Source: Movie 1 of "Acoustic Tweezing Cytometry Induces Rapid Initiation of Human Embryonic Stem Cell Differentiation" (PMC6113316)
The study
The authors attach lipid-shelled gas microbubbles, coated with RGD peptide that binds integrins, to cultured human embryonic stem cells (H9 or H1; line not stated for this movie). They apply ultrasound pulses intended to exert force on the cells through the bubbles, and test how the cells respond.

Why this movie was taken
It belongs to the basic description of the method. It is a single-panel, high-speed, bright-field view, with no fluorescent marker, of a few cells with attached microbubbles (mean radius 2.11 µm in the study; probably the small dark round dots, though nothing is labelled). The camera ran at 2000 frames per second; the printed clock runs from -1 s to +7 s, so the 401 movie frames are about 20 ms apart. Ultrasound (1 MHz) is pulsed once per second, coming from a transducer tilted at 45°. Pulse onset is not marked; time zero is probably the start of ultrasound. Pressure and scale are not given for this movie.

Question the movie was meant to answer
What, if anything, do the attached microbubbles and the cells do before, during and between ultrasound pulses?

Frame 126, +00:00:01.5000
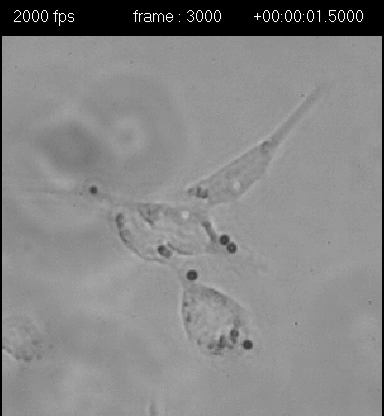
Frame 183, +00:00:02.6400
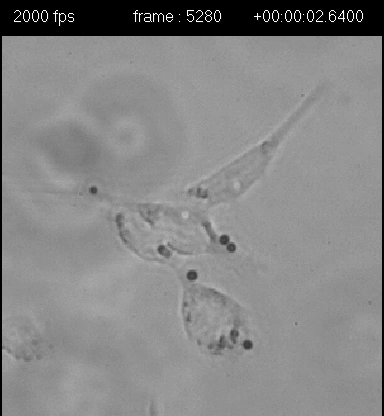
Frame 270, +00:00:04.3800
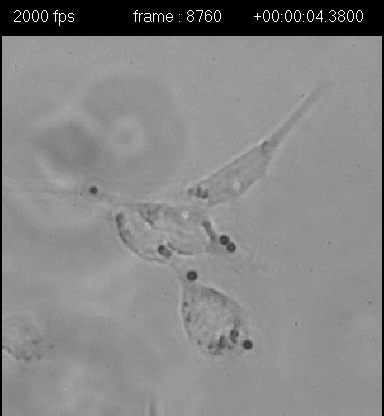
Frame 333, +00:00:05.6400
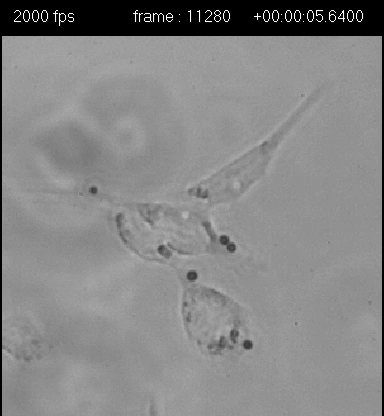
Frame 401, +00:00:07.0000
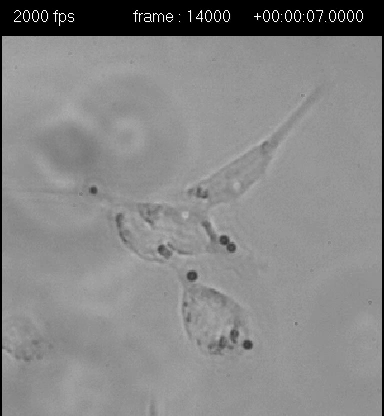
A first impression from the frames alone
The pair's attraction escalates over the first pulses, then locks into a closer spacing. Seen: near 1 s the two outlines remain distinct (frame 103). From the third pulse they overlap at the peak, as at frame 252, and they rest about 5% of a diameter closer after the pulses near 2 and 3 s. The spacing then stays the same although the snapping continues. The neck bubble's push does not grow over the same pulses, so a general rise in ultrasound output is unlikely. Established: oscillating bubbles attract more strongly as they approach. Inference: early pulses may have broken part of the outer bubble's attachment, or small approaches may have fed back on attraction until contact or shell repulsion set a limit. The cell-side anchor could thus have failed partly without losing the bubble.

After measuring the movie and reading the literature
Bubble pair snaps harder as its bubbles shrink
In one pair of gas bubbles stuck to a stem cell, the pull-together movement grew over the first three ultrasound pulses and the pair then rested slightly closer, but both bubbles had become smaller in steps at the pulses, so the closer rest is no evidence that the cell's grip tore.

What cannot be tested comes first: the file holds one frame in forty, has no depth information, and nothing marks the bond between bubble and cell. The escalating snap is one pair, and it did not repeat in the one snapping bubble that Movie 2 allows me to test.

Within those limits the observation is real. The pair rests 10.62 px apart. The first three pulses draw it together by 0.48, 1.11 and 2.09 px, and from then on the minimum is always about 8.7 px. After pulses 3 and 4 it rests at 10.35 and 10.1 px, 5% closer than at the start, and stays there. The neck bubble is pushed 3.2-3.7 px every time and the cells hardly drift, so output, timing and drift do not explain it.

The first reader missed that both bubbles shrink. The outer one loses radius in steps at pulses 1-3 (-0.21, -0.16, -0.44 px) and the inner one at pulses 1 and 4 (-0.15, -0.16), with little change between pulses. A fit-free measure shows the outer bubble losing a quarter of its dark mass. The two pulses that shorten the rest spacing are those with the outer bubble's largest step and the inner bubble's second step. Relative to its size, the pair never rests closer than it did before ultrasound, in either of two overlap models. A torn anchor is therefore not needed.

Some measurements speak against a simple account. Pulses 1 and 2 shrank the bubbles while spacing rose by about 0.1 px. Other bubbles also lost a little apparent size at the first pulse, so part of that step may be a field-wide image effect. The fixed minimum looks like contact, but the size of the overlap depends on the model, and overlap in depth is likely to contribute.

Feedback through approach is contradicted: spacing widened before both larger snaps. Why the snap grew is open. Changed shell behaviour, room to close, or loosening of the outer anchor all remain; the outer bubble does most of the moving, but it recoils every time and the resting shift is shared by both bubbles.

In Movie 2, 4 of 4 fitted bubbles shrink in steps at pulses. The source paper reports shifts in rest position and ascribes them to adhesion or cytoskeleton; none of its five figures shows a pair or a radius, and Figure S1 was unavailable. The laboratory's 2023 paper already reports bubble attraction and slight shrinkage by gas leakage. This is a new case of a known kind, worth a caution: bubble size can change during the first pulses used to read cell mechanics.

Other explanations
1. Feedback from small approaches. Against: rest spacing rose 10.62 -> 10.74 -> 10.84 px before the two larger snaps; once rest fell to 10.1 px closing fell to 1.4 px. 5%.
2. Partial failure of the outer bubble's attachment. For: the outer bubble makes most of the pulse movement (about 0.5, 1.4, 2.1 px at pulses 1-3; inner 0.3 or less). Against: it recoils after every pulse, and the resting shift is shared: outer about 0.4 px, inner about 0.6 px over the movie. The needed test, labelling integrin or membrane at the bubble, is not possible in this bright-field file. Contributor to the escalation: 35%; main cause of the closer rest: 10%.
3. One bubble rises, so projected spacing falls. For: fitted overlap at peak; outer core brightens 73 -> 92 -> about 83. Against: outer edge width does not broaden (1.7 to 1.5 px) and dark mass falls 25%. No depth data. 20% for the closer rest; likely contributor to peak overlap.
4. Higher output or frame timing. Against: neck bubble constant. Under 5%.
5. Codec, focus or contrast artefact. For: at the first pulse the lower-right bubble also falls 0.13 px and the faint left bubble 0.17 px (noisy, pre-pulse SD 0.065), so part of the first step could be a field-wide image change. Against: cell texture contrast steady; the larger steps at pulses 2-4 are not shared by those bubbles. Under 10%, for the first step only.

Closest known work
NEAREST: PMC10590420 (opened), same technique on human pluripotent stem cells. Same: integrin-bound bubbles move in different directions through secondary Bjerknes force; bubble size falls slightly 'due to leaking of gas'; residual displacement grows while displacement per pulse steadies after the first pulses. Left as new: a touching pair followed pulse by pulse, size steps set beside spacing, and a growing snap in one pair.
PMC7832861 (opened by keyword): lipid bubbles deflate after ultrasound, more at 150 than 50 kPa; no pairs or cells in the passages read.
PMC6187510 (opened by keyword): free polymer-coated bubbles form non-coalescing doublets by secondary Bjerknes force; no anchors.
PMC6450871 (opened by keyword): the technique in macrophages; my terms found no pair result. It cites Chen 2015, 'Two-bubble acoustic tweezing cytometry' (Biophys J), which I could not find in the archive or read; it may already cover attached pairs.

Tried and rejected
Duplicate frames: none. Drift: at most 0.11 px. Confusion of radius with spacing: tested on synthetic pairs and by a second overlap model on the real pair; trends hold, absolute gaps do not. Field-wide contrast change: tested on cell texture and on the other bubbles. Size of all five bubbles in Movie 1: clear large steps only in the pair; lower-right bubble 4.80->4.66, mostly at the first pulse; neck bubble 5.17->5.01 gradually; left bubble too noisy. Escalation in Movie 2: not found. Not testable: the 2000 fps originals, bubble height, shell state, and the anchor bond. Nine literature searches.

